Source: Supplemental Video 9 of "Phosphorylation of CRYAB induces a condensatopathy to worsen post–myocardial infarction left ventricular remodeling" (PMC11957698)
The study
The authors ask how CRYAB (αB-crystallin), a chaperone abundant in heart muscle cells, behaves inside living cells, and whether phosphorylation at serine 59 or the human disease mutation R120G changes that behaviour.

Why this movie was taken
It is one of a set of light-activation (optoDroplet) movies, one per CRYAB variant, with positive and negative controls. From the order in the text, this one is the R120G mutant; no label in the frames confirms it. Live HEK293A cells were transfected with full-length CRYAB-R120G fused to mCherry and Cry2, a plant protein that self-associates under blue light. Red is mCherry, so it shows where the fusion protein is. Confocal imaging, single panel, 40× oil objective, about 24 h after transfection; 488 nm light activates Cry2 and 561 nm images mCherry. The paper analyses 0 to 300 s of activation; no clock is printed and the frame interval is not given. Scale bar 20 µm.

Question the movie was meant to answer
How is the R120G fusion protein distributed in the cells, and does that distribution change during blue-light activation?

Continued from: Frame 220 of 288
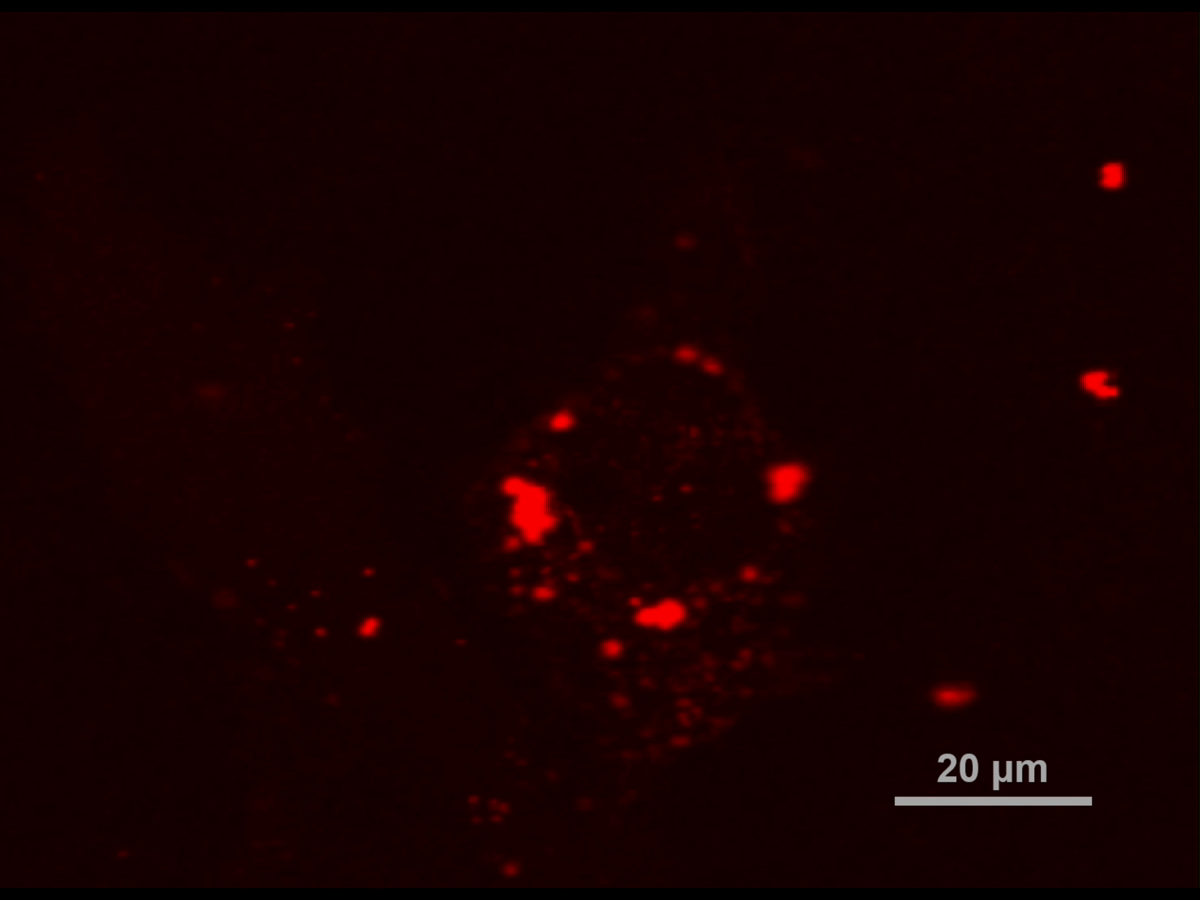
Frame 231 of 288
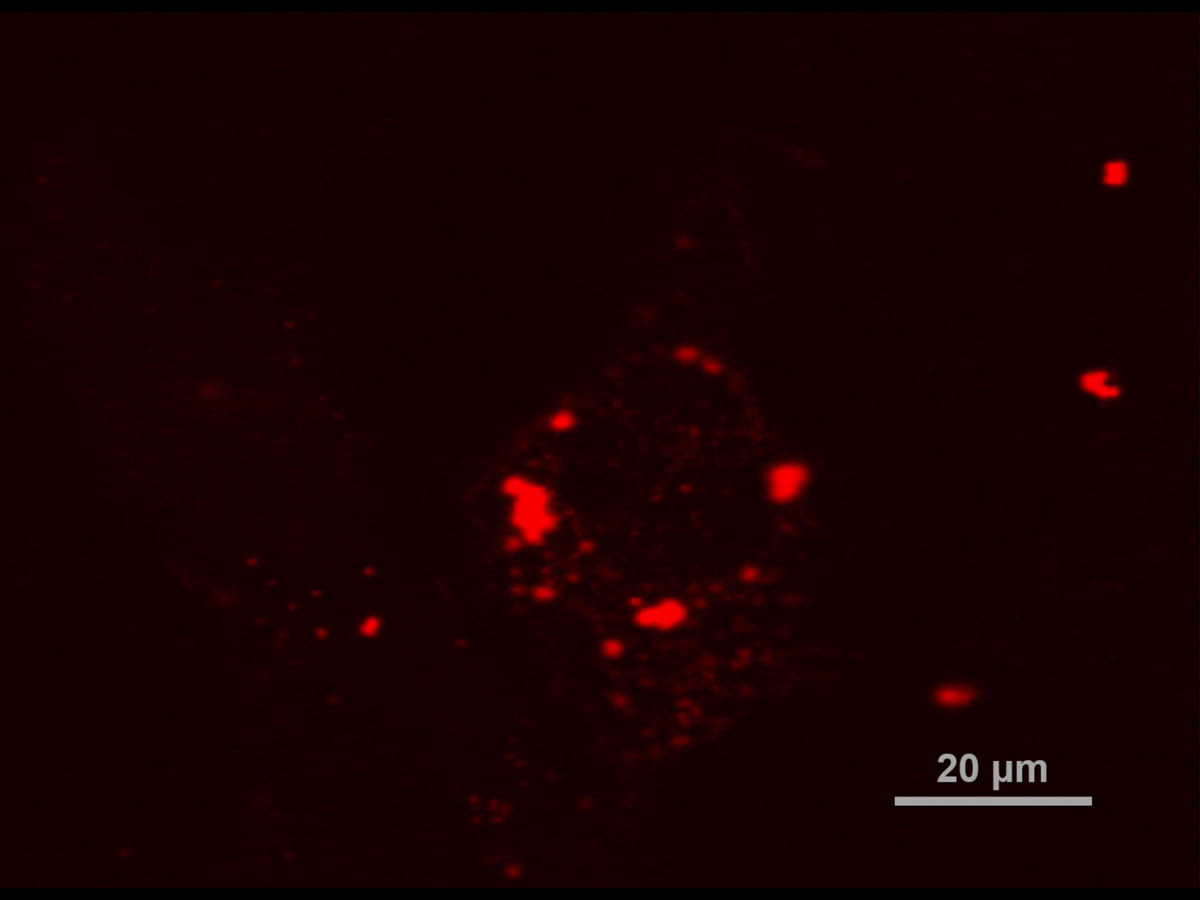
The CRYAB-R120G assemblies still show no visible response to activation, about 240 s in if the frames span the analysed 300 s evenly. The central cell's large bodies keep their lobes, the rim pair stays apart, and the faint band beside the notched body persists without beading. No lasting new puncta form there or in the dim neighbour, so the soluble pool still appears too small or too tightly bound for Cry2 to build resolvable condensates.

The lowest punctum beneath the central cell, which had moved toward the cell body, slips back by roughly 0.3 µm. This partial return makes sustained motor-driven transport less likely and suggests local cytoplasmic movement or jiggling on a loose tether. The uppermost isolated body also shifts by about 0.4 µm, mostly late in the interval, without rounding, while the cleft body stays put, as expected if it is a loosely held particle.

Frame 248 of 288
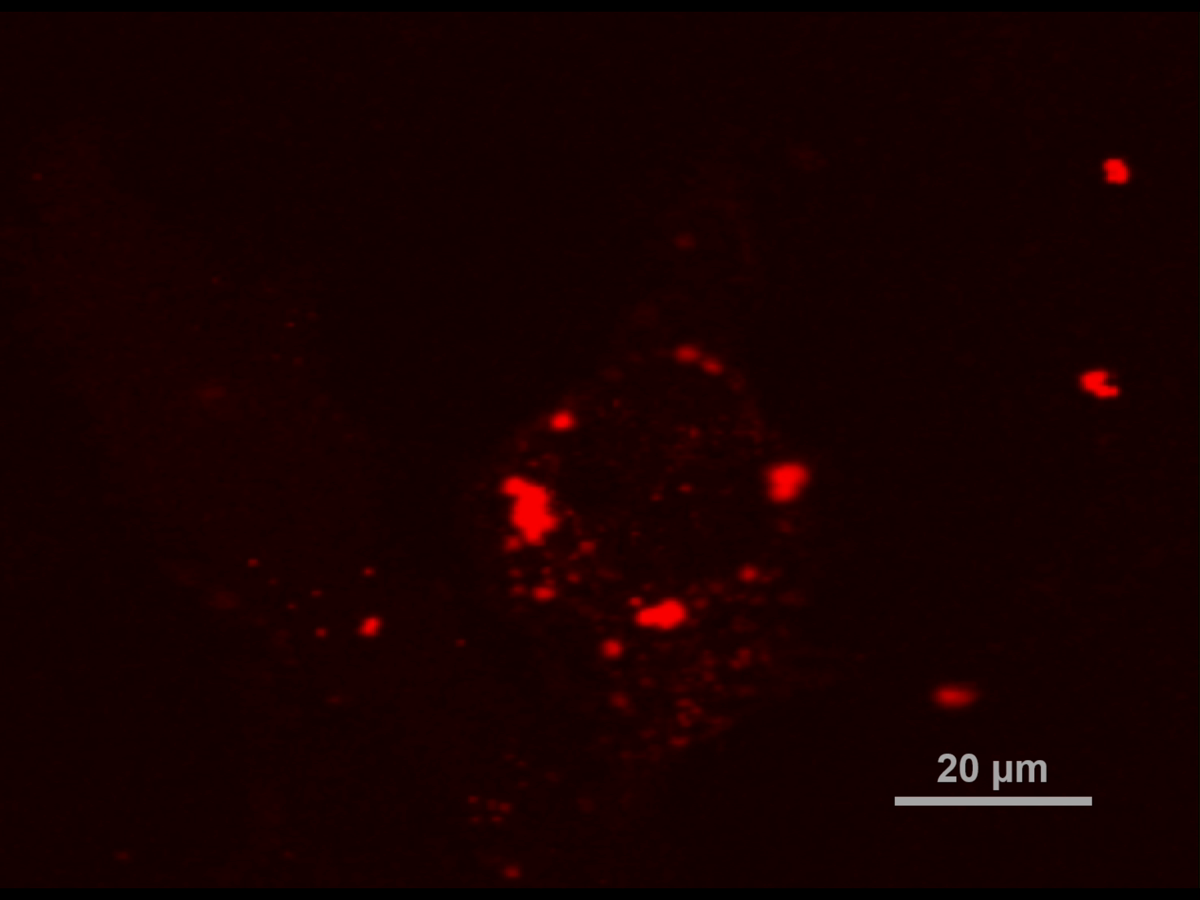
The CRYAB-R120G assemblies still show no visible response to activation, about 260 s in if the frames span the analysed 300 s evenly. The central cell's lobed bodies keep their outlines, the rim pair stays apart, and no lasting new puncta form there or in the dim neighbour. The lowest punctum beneath the central cell now stays close to where it slipped back to, which fits a loose tether better than ongoing transport.

The uppermost isolated body goes from a squarish to a slanted, notched outline in one quick step near the middle of the interval, then holds it, while the cleft body stays unchanged. A liquid relaxing under surface tension should become rounder, so this is more likely a stiff, loosely held particle turning or tipping in the focal plane. It is probably outside the central cell, so it adds little about aggregates in living cytoplasm.

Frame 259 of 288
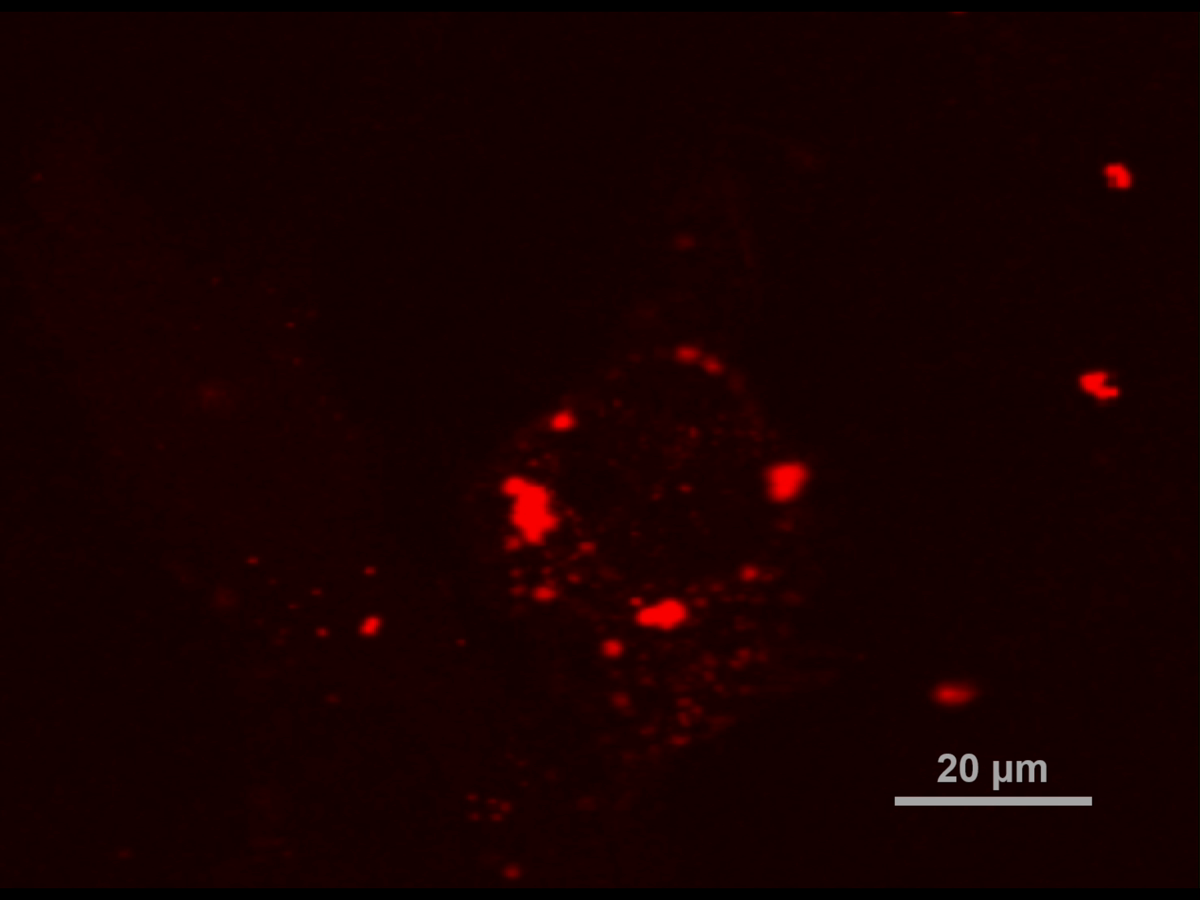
The CRYAB-R120G assemblies still show no visible response to activation, about 270 s in if the frames span the analysed 300 s evenly. The central cell's large bodies keep their lobes, the rim pair stays apart, and no lasting new puncta form there or in the dim neighbour. The lowest punctum beneath the cell and the sparse cluster above it hold position. The strand in the upper extension is again discernible without beading, so its little fusion protein is still not building resolvable condensates.

The uppermost isolated body jumps by almost a micron between two images early in the interval, and its notch opens into a hook-like outline. It then settles back by about 0.4 µm and keeps the hook, while the cleft body stays close to its place. Having tipped before, it is probably a stiff, loosely held particle turning again and showing another face. Flow under surface tension should close the notch, but its likely position outside the central cell keeps this weak evidence about living cytoplasm.

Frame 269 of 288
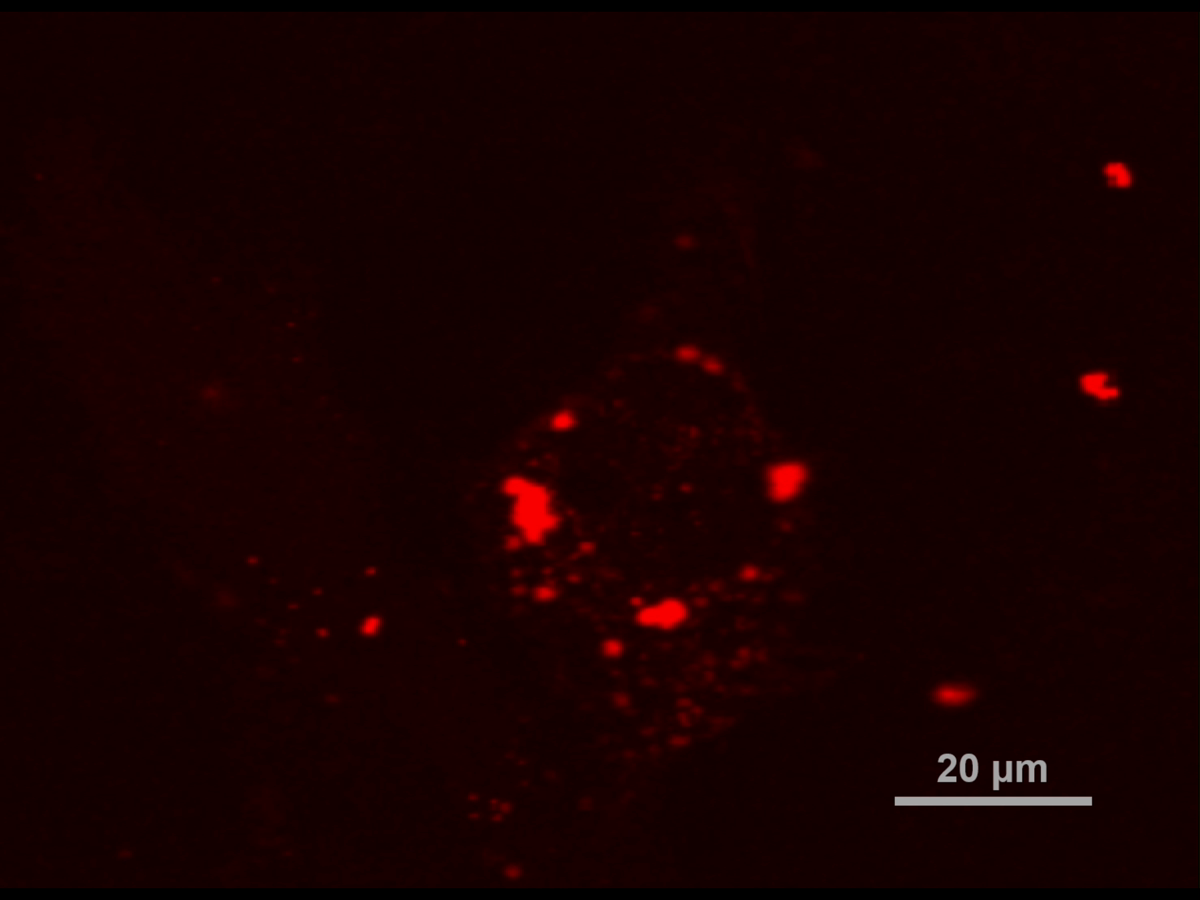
The CRYAB-R120G assemblies show no visible response over this interval either, at about 280 s if the frames span the analysed 300 s evenly. The central cell's large bodies keep their lobes, the rim pair stays apart, the faint specks in the presumed nuclear region stay in place, and no lasting new puncta form there or in the dim neighbour. The lowest punctum and the sparse cluster above it also hold position, and the uppermost isolated body keeps its hook-like outline.

This long stability fits mutant protein held mostly in assemblies that predate the recording, leaving little for Cry2 to recruit. However, nothing in these cells independently reports that Cry2 was activated, so too little effective light or impaired Cry2 inside dense aggregates could also give no response. The positive-control movie must show that the illumination works; photobleaching recovery would test more directly whether protein still exchanges within these bodies.

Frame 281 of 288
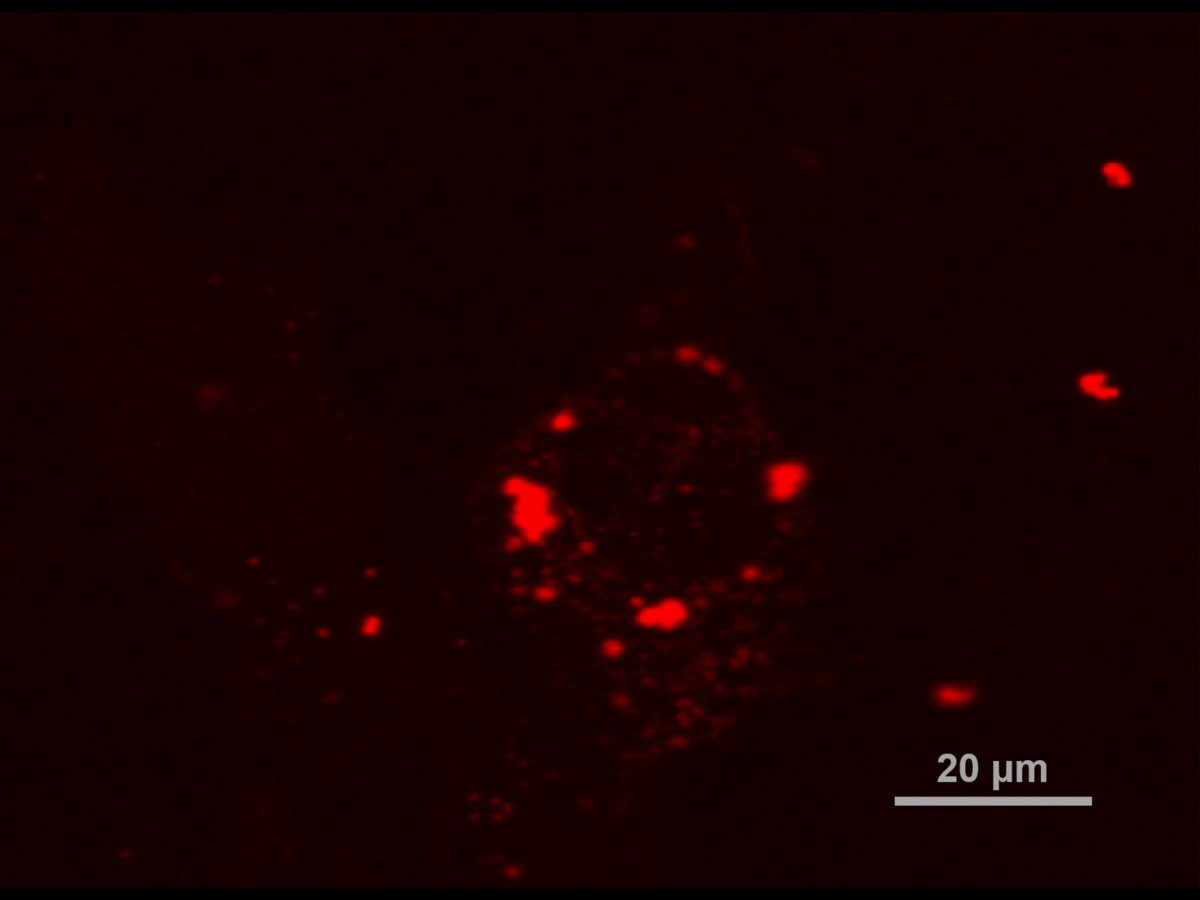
The CRYAB-R120G assemblies in the central cell still show no visible response to activation, at about 290 s if the frames span the analysed 300 s evenly. The large bodies keep their lobes, the rim pair stays apart, and no lasting new puncta form there or in the dim neighbour. Almost the whole analysed period has thus passed without resolvable recruitment, consistent with most of the mutant protein having been held in assemblies from the start.

The uppermost isolated body swings past the middle of the interval into a more slanted, bean-like arc. Its notch becomes a little shallower but persists, with a dimmer patch still lying inside the bend. A fluid relaxing under surface tension should close the notch and shorten the body, yet the body stays as elongated as before, and the cleft body keeps its cleft. Another small turn of a stiff, loosely held particle is therefore the likelier reading, although a single plane cannot exclude some internal rearrangement.

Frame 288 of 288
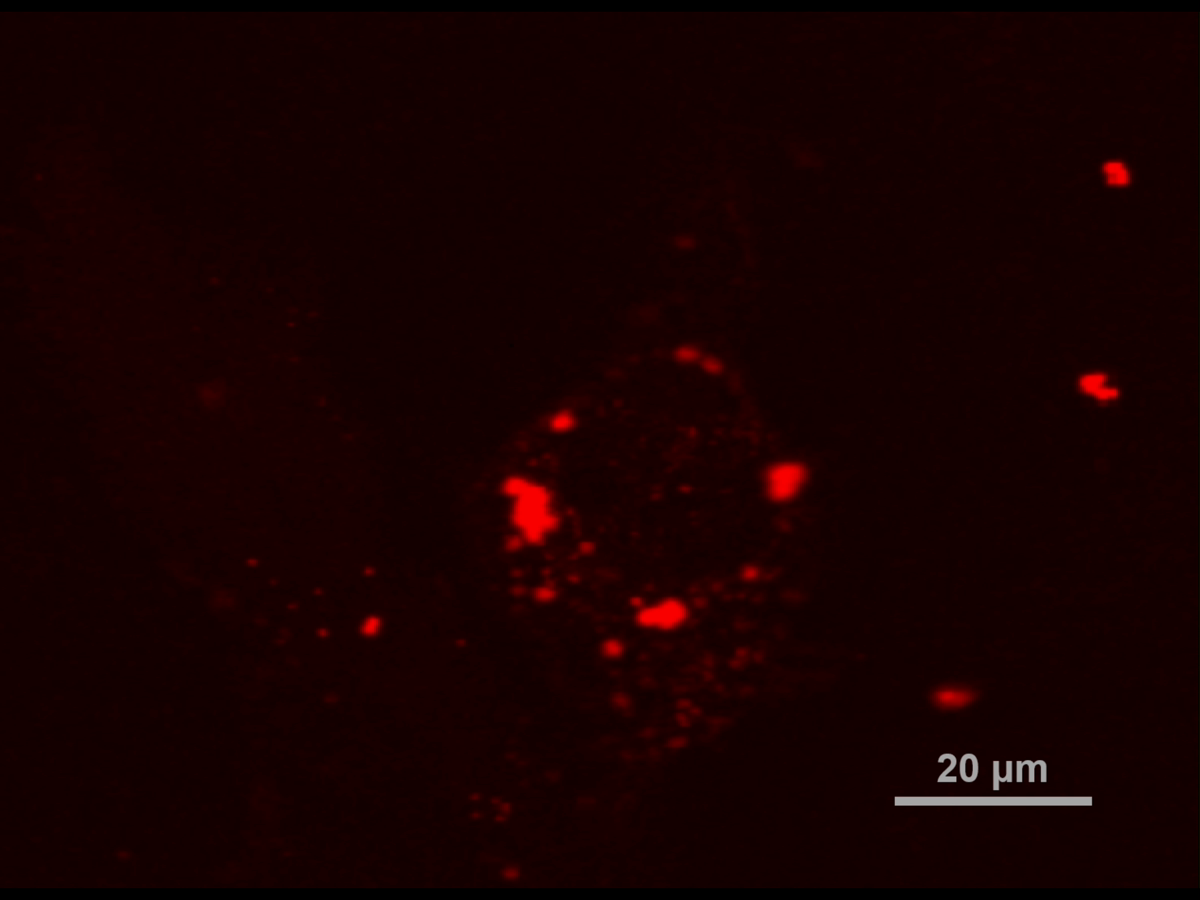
The CRYAB-R120G assemblies end the movie as they began, condensed and without a visible response to activation. The central cell's large bodies keep their lobes, the rim pair is still two puncta, and no lasting new puncta form there or in the dim neighbour. The simplest reading remains that most of the mutant protein was already held in stiff or very viscous assemblies, leaving little for Cry2 to recruit. Exchange within those bodies and growth hidden by clipped brightness remain untested, and the positive control is still needed to show that the light was effective.

The uppermost isolated body becomes more compact as the dim patch inside its bend brightens, but a shallow notch remains. It resembles the slanted, notched view it showed just after it first tipped, and does not return to the squarish outline before that, while the cleft body keeps its cleft. Moving back through an earlier view favours a stiff particle turning in and out of the focal plane over a fluid steadily rounding up, though a single plane cannot settle it.

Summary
CRYAB normally keeps client proteins soluble through dynamic oligomers. The R120G mutation destabilises these oligomers in other work, and Cry2 should add contacts between molecules under blue light. Here the fusion protein (variant inferred from video order) is condensed from frame 1. The central cell holds a few lobed bodies around its presumed nucleus and many cytoplasmic puncta, with little haze. Untagged R120G in HEK293 cells also gives fine granules with perinuclear aggregation, while wild type is diffuse [PMC3057972], so this pattern needs neither Cry2 nor light. Assuming the frames span 300 s evenly, it persists at about 80 s (frame 80), 175 s (168), 240 s (231) and 300 s (288). No new population of puncta appears, the rim pair never merges and the largest bodies keep their lobes. The haze fades by about a quarter in both cells, and many rim and cytoplasmic puncta dim or blur, while faint specks in the nuclear region sharpen slightly. Bleaching plus a slow focus change would explain this. A few small puncta shift by under a micron, one of them out and partly back. Most protein was probably already held in stiff or very viscous assemblies, leaving little for Cry2 to recruit.

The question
The R120G fusion protein is distributed as irregular perinuclear bodies and scattered puncta from the start, and blue light does not visibly redistribute it. The movie answers this clearly for the resolvable pattern in the central cell: compare frame 1 with frames 80, 168, 231 and 288. The brightly condensed share of the cell area falls slightly, from about 5.5% to 5.0%, whereas in another movie of this set (Supplemental video 3, construct not named in the file) it rises about sevenfold. It answers only partly why. Clipped brightness could hide growth of the large bodies, and soluble protein may lie below a clustering threshold. Nothing in these cells confirms that Cry2 was activated or, if frame 1 is already under blue light, what preceded it. The file also holds only about 53 distinct images, roughly one every 5–6 s on that timing, so faster events would be missed. Persistent lobes favour a gel-like or solid state, but exchange was not measured. Only one cell is richly informative, and the variant is unlabelled.

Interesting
1. The largest assemblies sit against the presumed nucleus, while small puncta fill the cytoplasm. Aggregates may be gathered there, as in aggresomes, though several separate bodies fit that only loosely. The pattern is clear; its cause is a guess. Staining for vimentin, γ-tubulin and p62, and disrupting microtubules early in expression, would test it.

2. Assemblies on opposite sides of the presumed nucleus draw gradually closer along three axes, by about 0.4–0.8 µm (roughly 2–3%). The neighbour's brightest punctum does not follow, so uniform image shrinkage is unlikely. The cell or nucleus may be contracting or rounding, or the focal plane may be moving through a domed cell. Confidence in the movement is moderate, in its cause low. A nuclear and membrane marker in z-stacks, with and without blue light, would help.

3. Faint specks within the presumed nuclear region keep their places and sharpen over roughly the first 120 frames while rim puncta dim. They may be nuclear assemblies, or cytoplasmic puncta above or below coming into focus. CRYAB enters nuclear speckles when phosphorylated, but R120G is reported to inhibit this (work cited in PMC3762725), so the focus reading is favoured. Z-stacks with a DNA dye and SC35 staining would decide.

4. The dim neighbour's haze is about as bright as the diffuse background of the heavily aggregated central cell. Soluble R120G may be capped at a similar level in both, with the excess aggregated. Confidence is low, because thickness and out-of-focus light differ. Comparing haze with total expression across many cells would test it.

